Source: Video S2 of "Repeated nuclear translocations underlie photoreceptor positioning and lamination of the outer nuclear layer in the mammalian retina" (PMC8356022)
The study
The authors live-image explanted retinae from young mice, track the nuclei of newly born, post-mitotic photoreceptors along the apico-basal (radial) axis of the tissue, and test which parts of the cytoskeleton matter for nuclear position and for layering of the retina.

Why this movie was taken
It is part of the basic description of rod nuclei in untreated tissue, and shows one example cell. The retina is a live explant from a postnatal day 3 Nrl.GFP+/+ mouse, in which post-mitotic rods express GFP (green). The nucleus fills most of the rod cell body, so cell body position is taken as nuclear position. The red dot is an added mark on the nucleus of the highlighted rod, not a fluorescent signal. Single narrow panel, two-photon time-lapse, one frame every 10 min; the printed clock (hh:mm) runs from 00:00 to 06:30. Scale bar 10 µm. The long side of the panel is probably the apico-basal axis, with apical probably at the top; the caption does not state this.

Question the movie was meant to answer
Does the marked rod nucleus change position over time, and if so in which direction and how fast?

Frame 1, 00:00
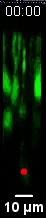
Newborn rods in this P3 retina are sorting into the future outer nuclear layer while the tissue is still crowded with dividing progenitors. Progenitors divide mainly at the apical surface. Their rod daughters switch on Nrl soon after the final division, so GFP marks cells committed to the rod fate. Each young rod is a slender, radially stretched cell whose nucleus fills and bulges the cell body, and in other developing neuroepithelia microtubule motors or actomyosin (the main driver in zebrafish retinal progenitors, PMC2791877) can move such a nucleus along the cell's length. The experiment asks whether a post-mitotic rod nucleus moves along this axis, which way and how fast.

At the start, most GFP-positive somata here lie in the probably apical half, elongated and staggered in depth, with thin processes reaching further apically. The marked rod is the outlier: its nucleus sits roughly 34 µm basal to the nearest clear GFP-positive soma in its column, well away from the likely rod layer. A faint strand runs apically from it, suggesting that it keeps an apical process. Its weak GFP probably reflects depth, because in another recording from this study a single rod fades at least fivefold as its nucleus descends; dimness therefore says little about when Nrl came on. One frame cannot tell whether this nucleus is descending, parked or returning.

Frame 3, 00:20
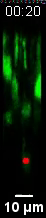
The marked rod's nucleus travels apically, back toward the other rods, and it does so in a step rather than a steady glide. It barely shifts in the first 10 minutes (about 0.5 µm), then covers roughly 5-6 µm in the next 10, about 0.5 µm/min. The faint GFP-positive cell body moves with the mark, so the soma itself is translocating. The thin strand still runs apically ahead of it, consistent with a nucleus travelling inside a process that already spans the tissue.

Neighbouring rods argue against whole-tissue drift: the next soma up in this column and the bright one at the far edge hardly move, while one upper soma shifts apically by several micrometres, though it is cut by the panel edge and could be changing focus.

A pause followed by a fast step would fit active transport, perhaps dynein pulling the nucleus along microtubules or actomyosin pushing from behind. Passive displacement by crowded neighbours remains possible, and one step cannot separate these.

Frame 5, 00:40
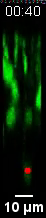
The marked rod's nucleus reverses, stepping about 6-7 µm basally in the first 10 minutes and then creeping roughly 1 µm apically. That return cancels the earlier apical step, so describing the nucleus as travelling back toward the other rods was premature: so far it is moving both ways. The faint soma goes with the mark, and a thin strand still reaches apically, so the nucleus probably slides within a process that remains extended.

Not all of this displacement belongs to the cell. The next rod soma up in its column drops 3-4 µm and the bright edge rod even more, while the apical ends of the processes barely shift. Measured against that next soma, the marked nucleus gains only about 3 µm basally, then gives back about 1 µm. Shared tissue deformation or crowding could therefore explain part of it. The remaining motion would fit opposing motors, perhaps kinesin and dynein, but also jostling by unlabelled neighbours.

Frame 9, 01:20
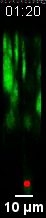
The marked rod's nucleus now makes net basal progress, ending about 7 µm deeper and moving away from the rods above. It advances in a ratchet-like pattern: about 3.5 µm basally, 1 µm back, then a fast 5-6 µm basal step (about 0.55 µm/min), followed by near-rest. Averaged over 40 min this is about 0.2 µm/min.

Several neighbouring rods also sink by 2-4 µm while the apical ends of the processes stay put, so some shared displacement persists. But the timing differs: the next soma up in the column shifts slightly apically during the marked nucleus's first basal step, hardly moves during its fastest, and drops about 4 µm only at the end, while the marked nucleus holds still. This favours cell-specific movement over tissue drift.

A faint strand still runs apically, consistent with the nucleus sliding inside a lengthening or already extended process. Bursts with small reversals would suit competing microtubule motors, with kinesin perhaps dominating, but pushing by unlabelled cells is not excluded.

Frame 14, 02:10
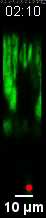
The marked rod's nucleus nearly stalls deep in the tissue, ending only about 2 µm more basal after 50 min (about 0.04 µm/min, against roughly 0.2 before). Its first move, just under 2 µm basally and straight back, is shared by the apical ends of neighbouring rods, so it is probably tissue wobble; some of the small reversals I earlier read as ratcheting may be the same. The next basal shift of about 2 µm, between 01:40 and 01:50, looks cell-specific, because the next soma up barely moves. The nucleus then holds its depth for 20 min, as if motor forces were balanced, or it had met a crowded or anchored region.

Meanwhile a slender GFP-positive body in the upper rod zone rises about 4-5 µm, mostly by 01:50. If this is a soma rather than a swelling in a process, rods are moving in opposite directions at once, which argues against bulk flow. Other rods brighten or fade, perhaps by crossing the focal plane.

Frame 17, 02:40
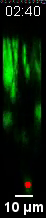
The marked rod's nucleus turns back apically after its basal travel falters. It creeps about 2 µm deeper over 20 min, to the deepest point so far (roughly 11 µm basal of its position at 00:00), then rises roughly 3.5-4 µm in 10 min (about 0.4 µm/min). That leaves it only about 1.5 µm above where it stood at 02:10. The reversal looks cell-specific: during it, the next soma up and the apical ends of the rods shift slightly basally. Faint GFP remains on both sides of the mark, so part of the jump could be mark placement within a dim soma.

Neighbouring rods also move independently. A swelling in the central upper rods, probably a soma, descends about 7 µm, mostly by 02:30, and the next soma up in the marked column sinks about 6 µm. Two rods at one side meanwhile rise 3-5 µm. These opposed movements further weaken bulk flow. They fit each cell balancing apical and basal forces, perhaps dynein against kinesin, but local exchange of crowded cells could also produce them.

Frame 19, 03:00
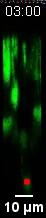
The marked rod's nucleus pauses for 10 minutes, then resumes its apical drift, rising about 2 µm (0.2 µm/min) by 03:00. The apical ends of neighbouring rods hold steady, while the next soma up in its column and the edge rod shift slightly basally during this rise, so tissue drift is unlikely. Support for a real nuclear step is weaker: faint GFP persists at and below the old position, so the mark may have shifted within a dim soma. A thin strand is again visible running apically from the cell, consistent with an attached process along which the nucleus could slide.

Higher up, a bright rod soma bulges out beneath a slender apical process; its basal tip descends about 4 µm by 02:50, then slows. Its widening and brightening could reflect a nucleus sliding down the process, or partly the cell entering focus. Another soma at the opposite side from the edge rod sinks 2-3 µm. Rods thus still move in opposite directions, which fits individually balanced forces, though crowding remains possible.

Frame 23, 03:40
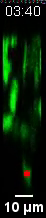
The marked rod's nucleus keeps moving apically in a step: it nearly rests until 03:10, rises about 3-3.5 µm by 03:20 (roughly 0.3 µm/min), then almost holds, for a net rise of about 4 µm. Its GFP-positive soma is now clearer, a spindle tapering apically into a thin process and basally into a short tail. The basal end of the soma also rises, but only about 2 µm. Some real translocation is therefore likely, although part of the step could still be mark placement or a change in soma shape.

The next soma up in its column rises about 4.5 µm, more gradually, so the gap does not close and some local shared movement is possible. The whole tissue is not shifting, however. The apical ends of the rods stay nearly fixed, and the bright central rod sinks about 3 µm by 03:10 before stalling. The edge rod hardly moves during the marked nucleus's fast step, then rises about 2.5 µm by 03:40 while that nucleus holds. Rest followed by a fast step would suit intermittent dynein pulling or actomyosin pushing, though displacement by unlabelled neighbours remains possible.

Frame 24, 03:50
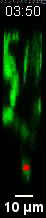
The marked rod's nucleus takes another apical step, about 3.5 µm in 10 min (0.35 µm/min), after its near-rest. The basal tip of the GFP-positive soma rises by almost as much, so the cell body is translocating with its nucleus.

This step is harder to credit to the cell alone. Three bright rods on one side of the field also rise about 3 µm, and the apical ends there lift by roughly 2 µm, suggesting that local tissue shift contributes. That shift is not uniform: the edge rod opposite rises only about 1 µm, and the next soma up in the marked column hardly moves. The marked nucleus therefore closes on that soma by about 3 µm, the clearest evidence for independent apical movement in this interval, which dynein pulling or actomyosin pushing could produce.

A rod in the upper group looks broader and brighter and now meets the one below, perhaps because more of its soma has entered focus.

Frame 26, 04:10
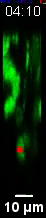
The marked rod's nucleus now makes its largest apical run so far, about 10 µm in 20 min: roughly 2 µm first, then 7-8 µm in the next 10 min (about 0.75 µm/min). The soma's basal end rises with it and its old site is left dark, so the cell body has translocated. By my running tally, its earlier basal travel is more than recovered.

The apical ends of the rods stay nearly fixed, the edge rod does not rise, and the next soma up in the column sinks about 4 µm. The marked soma shifts sideways and comes to lie against that neighbour, closing the gap from both sides. The bright rod above, nearer the opposite edge, rises 4-5 µm during the fast phase, so some local shared movement is possible, while the upper bright rod descends.

Acceleration after slower steps would fit dynein pulling or actomyosin contraction behind the nucleus. The opposed neighbour movement could also reflect cells exchanging places, which this movie cannot separate.

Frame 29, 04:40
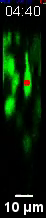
The marked rod's nucleus makes a sustained apical run back into the rod-rich zone, about 37 µm in 30 minutes. It covers roughly 19 µm in the first 10 min (1.9 µm/min), then about 9 µm in each of the next two (0.9 µm/min), far faster than before. The basal end of the soma rises with it and the old site is left dark, so the cell body translocates.

Tissue drift cannot explain this: the lower bright rod rises only about 2 µm and returns, while the dim neighbour touched at 04:10 stays behind after sinking 1-2 µm. That weakens my idea of cells exchanging places.

The soma narrows apically into a thin strand, then aligns with it as the distance to the strand's apical end shortens. The nucleus is probably sliding along a retained process. Such directed speed favours active transport, perhaps dynein on microtubules, though actomyosin pushing remains possible. The soma's brightening may partly reflect depth or focus.

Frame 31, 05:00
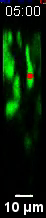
The marked rod's nucleus brakes as it settles among the other rods. It rises about 5 µm in the first 10 minutes (0.5 µm/min, roughly half its previous speed), then slips back about 1 µm. The basal end of the soma rises by a similar amount and then holds, so the cell body stops with it.

The small slip is not a convincing reversal: the upper and lower bright rods and a slender rod between them sink about 1-2.5 µm in the same 10 minutes, so shared tissue movement could explain it. The earlier rise outpaces the neighbours, which lift only about 1 µm or stay put, so most of it belongs to the cell.

The soma's bright apical taper advances with it by about 4 µm, so its tip is probably not the cell's fixed apical end. Fading dynein pull or actomyosin push could slow the nucleus, as could resistance from crowded rod somata; the movie cannot separate these.

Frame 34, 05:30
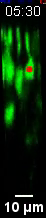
The marked rod's nucleus has not finished its ascent: it rests for 20 minutes, slipping about 1 µm basally, then steps about 4.5-5 µm apically by 05:30 (nearly 0.5 µm/min). The soma's basal end rises equally, so the cell body moves too. The earlier braking was therefore a pause rather than arrival.

The soma broadens during the pause, leaving a sharper neck beneath its thin apical process. This could reflect relaxation of an elongated cell body, or a change in depth or focus. The process's bright tip climbs about 6-7 µm overall, nearly reaching the other rods' apical ends, which supports the view that it was not a fixed end.

The final step is partly shared: the apical ends and the dim basal neighbour rise about 1-2 µm, and the slender adjacent rod about 2.5-4 µm. But the lower bright rod sinks about 2.5 µm, pulling away from that slender rod. Intermittent dynein pulling or actomyosin pushing remains plausible, with local crowding contributing.

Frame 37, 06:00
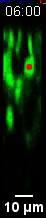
The marked rod's nucleus settles again high among the other rods, rising only about 1 µm by 05:40 and then holding its depth for 20 min. The soma's basal end follows the same course. The cell keeps its thin apical process, whose bright tip, after its earlier climb, now stays roughly level. With the soma rounded beneath a distinct neck, apical and basal forces on the nucleus may be near balance, but an earlier pause ended in another step, so arrival is not certain.

Neighbouring rods move the other way. The slender rod beside it sinks about 4.5 µm in fairly even steps (0.15 µm/min on average), its apical end falling further than its basal end, so the cell body also shortens. The upper bright rod's basal part sinks about 2.5-4 µm, and the lower bright rod about 2 µm. The apical ends sink only about 1 µm, so bulk drift explains little of this. Basal transport, perhaps by kinesin, is possible. So is displacement by unlabelled cells, which probably occupy the widening dark gap above the slender rod.

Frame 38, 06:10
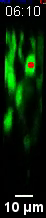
The marked rod's nucleus essentially holds its high position, rising about 1 µm (0.1 µm/min) with its soma's basal end following. That is too small to call a new step, but it extends the stay near this depth to about 30 min, which makes arrival more plausible without proving it. The soma stays broad beneath its apical process, which has dimmed and shifted sideways, probably by leaving focus rather than retracting.

Neighbouring rods keep sinking: the upper and lower bright rods descend about 1-2 µm and the slender rod about 3 µm, and a swelling in a thin apical process also slides basally. The apical processes and the marked rod shift about 1 µm sideways while the lower bright rod shifts the other way, so the tissue is probably shearing or tilting slightly, and some of this descent may be shared. The marked nucleus still resists it, consistent with a local balance of forces, whether from opposing motors or from packing among unlabelled cells.

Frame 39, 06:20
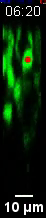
The tissue, more than the marked rod, does the moving here. The nucleus rises about 3 µm (0.3 µm/min) and shifts nearly 2 µm sideways with its soma, but the lower bright rod rises about 4 µm, the slender rod about 2 µm, the upper bright rod 1-3 µm and the apical ends 2-3 µm, most of them displaced to the same side. The nucleus does not clearly outpace its neighbours, so this is weak evidence for another active step; it still holds its place among the rods.

The shift is not uniform: the slender rod and the dim basal rod rise only about half as far as the lower bright rod, as expected if the explant flexes or stretches slightly. The lower bright rod more than regains the height it lost by 06:10, so its small descent was probably mostly tissue movement. The slender rod regains only part of its loss, so some of its descent may be its own.

The marked cell's apical process is clearer again, supporting the view that it had left focus rather than retracted. The nucleus thus remains beneath an intact process.

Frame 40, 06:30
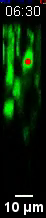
The marked rod's nucleus ends the movie still high among the other rods, slipping about 1 µm basally while its soma's basal end hardly moves. The slip runs against the neighbours: the upper bright rod's basal end and the slender rod rise about 1 µm, the lower bright rod about 2.5 µm and the dim basal rod about 3 µm. Shared drift therefore does not explain it, though a slight change in soma shape or mark placement easily could. The soma still tapers into an apical process, so the nucleus appears held rather than detached.

To answer the question, this post-mitotic nucleus first went roughly 11 µm basally by 02:30, then returned to finish about 60 µm apical of its start. Over half of that came in 30 min, at up to 1.9 µm/min. Slow, reversible steps plus one fast run fit intermittent active transport, perhaps dynein-driven, but identifying the motor needs perturbation.

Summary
Newborn rods keep long radial processes, within which the nucleus-filled soma can be repositioned after the final division. Here one GFP-positive rod's nucleus moved in both directions before returning to the rod-rich zone, on the probable assumption that apical is up. It stepped unevenly, with reversals, to roughly 9 µm basal of its start by 02:10 and 11 µm by 02:30. It turned apically by 02:40 and rose in mostly slow steps, passing its starting depth by 03:50. From 04:10 to 04:40 it ran about 37 µm apically, at up to 1.9 µm/min. It then slowed, paused, stepped again by 05:30, and stayed high among other rods to 06:30, with its soma beneath an apical process. The soma moved with its nucleus during the large displacements, while neighbours moved less or oppositely. This fits intermittent active transport, perhaps dynein pulling along microtubules or actomyosin pushing, with tissue flexing and crowding superimposed. In other work, retina-wide loss of dynein heavy chain leaves the outer and inner nuclear layers disorganised by P6 (PMC7951903), whereas actomyosin is the main driver in zebrafish retinal progenitors (PMC2791877). The movie does not identify the motor.

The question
Yes, the marked nucleus changes position, first basally and then mainly apically. It goes about 11 µm basal between 00:00 and 02:30 and recovers this by 03:50. It lies about 57 µm apical of its start at 05:30 and 61 µm at 06:30. The neighbours' apical ends rise only about 4-5 µm overall, leaving roughly 56 µm of relative movement. Net speed averages 0.16 µm/min, steps reach about 0.3-0.75 µm/min, and the fast run 0.9-1.9 µm/min. The movie answers clearly for net displacement and the fast run, but only partly for small steps, which overlap with tissue drift and mark placement. One selected cell cannot show what is typical of rods.

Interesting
1. The nucleus appears to switch between slow, reversible stepping and a fast, persistent run. Zebrafish retinal progenitors show a similar mix, with persistent apical runs of 5-30 min before division (PMC2791877), but this rod is post-mitotic. One motor system could come to dominate. I am confident of the speed difference, but unsure of the cause. Faster imaging with a nuclear marker, plus acute dynein, kinesin or myosin II inhibition, would test it.

2. Neighbouring rods moved independently. The dim rod just apical to the marked one ended about 13 µm more basal, and the marked rod overtook it. This could reflect individual bidirectional transport or exchange within crowded tissue. I am moderately sure of the opposed motion, less so of that rod's continuous identity. Labelling all nuclei and impairing motors in sparse rods would separate these.

3. The marked soma changed from a spindle with a short basal tail (03:40) to a broad body beneath an apical neck (05:30). The nucleus might be squeezed while it travels and round up when it stops, although the optical section through the cell could also change. I have low confidence. The accompanying brightening is probably mostly depth rather than rising Nrl expression, because another untreated rod in this study dims as its nucleus descends. Three-dimensional membrane imaging with a nuclear-envelope marker would test the shape change, and a constitutive second reporter the brightness.

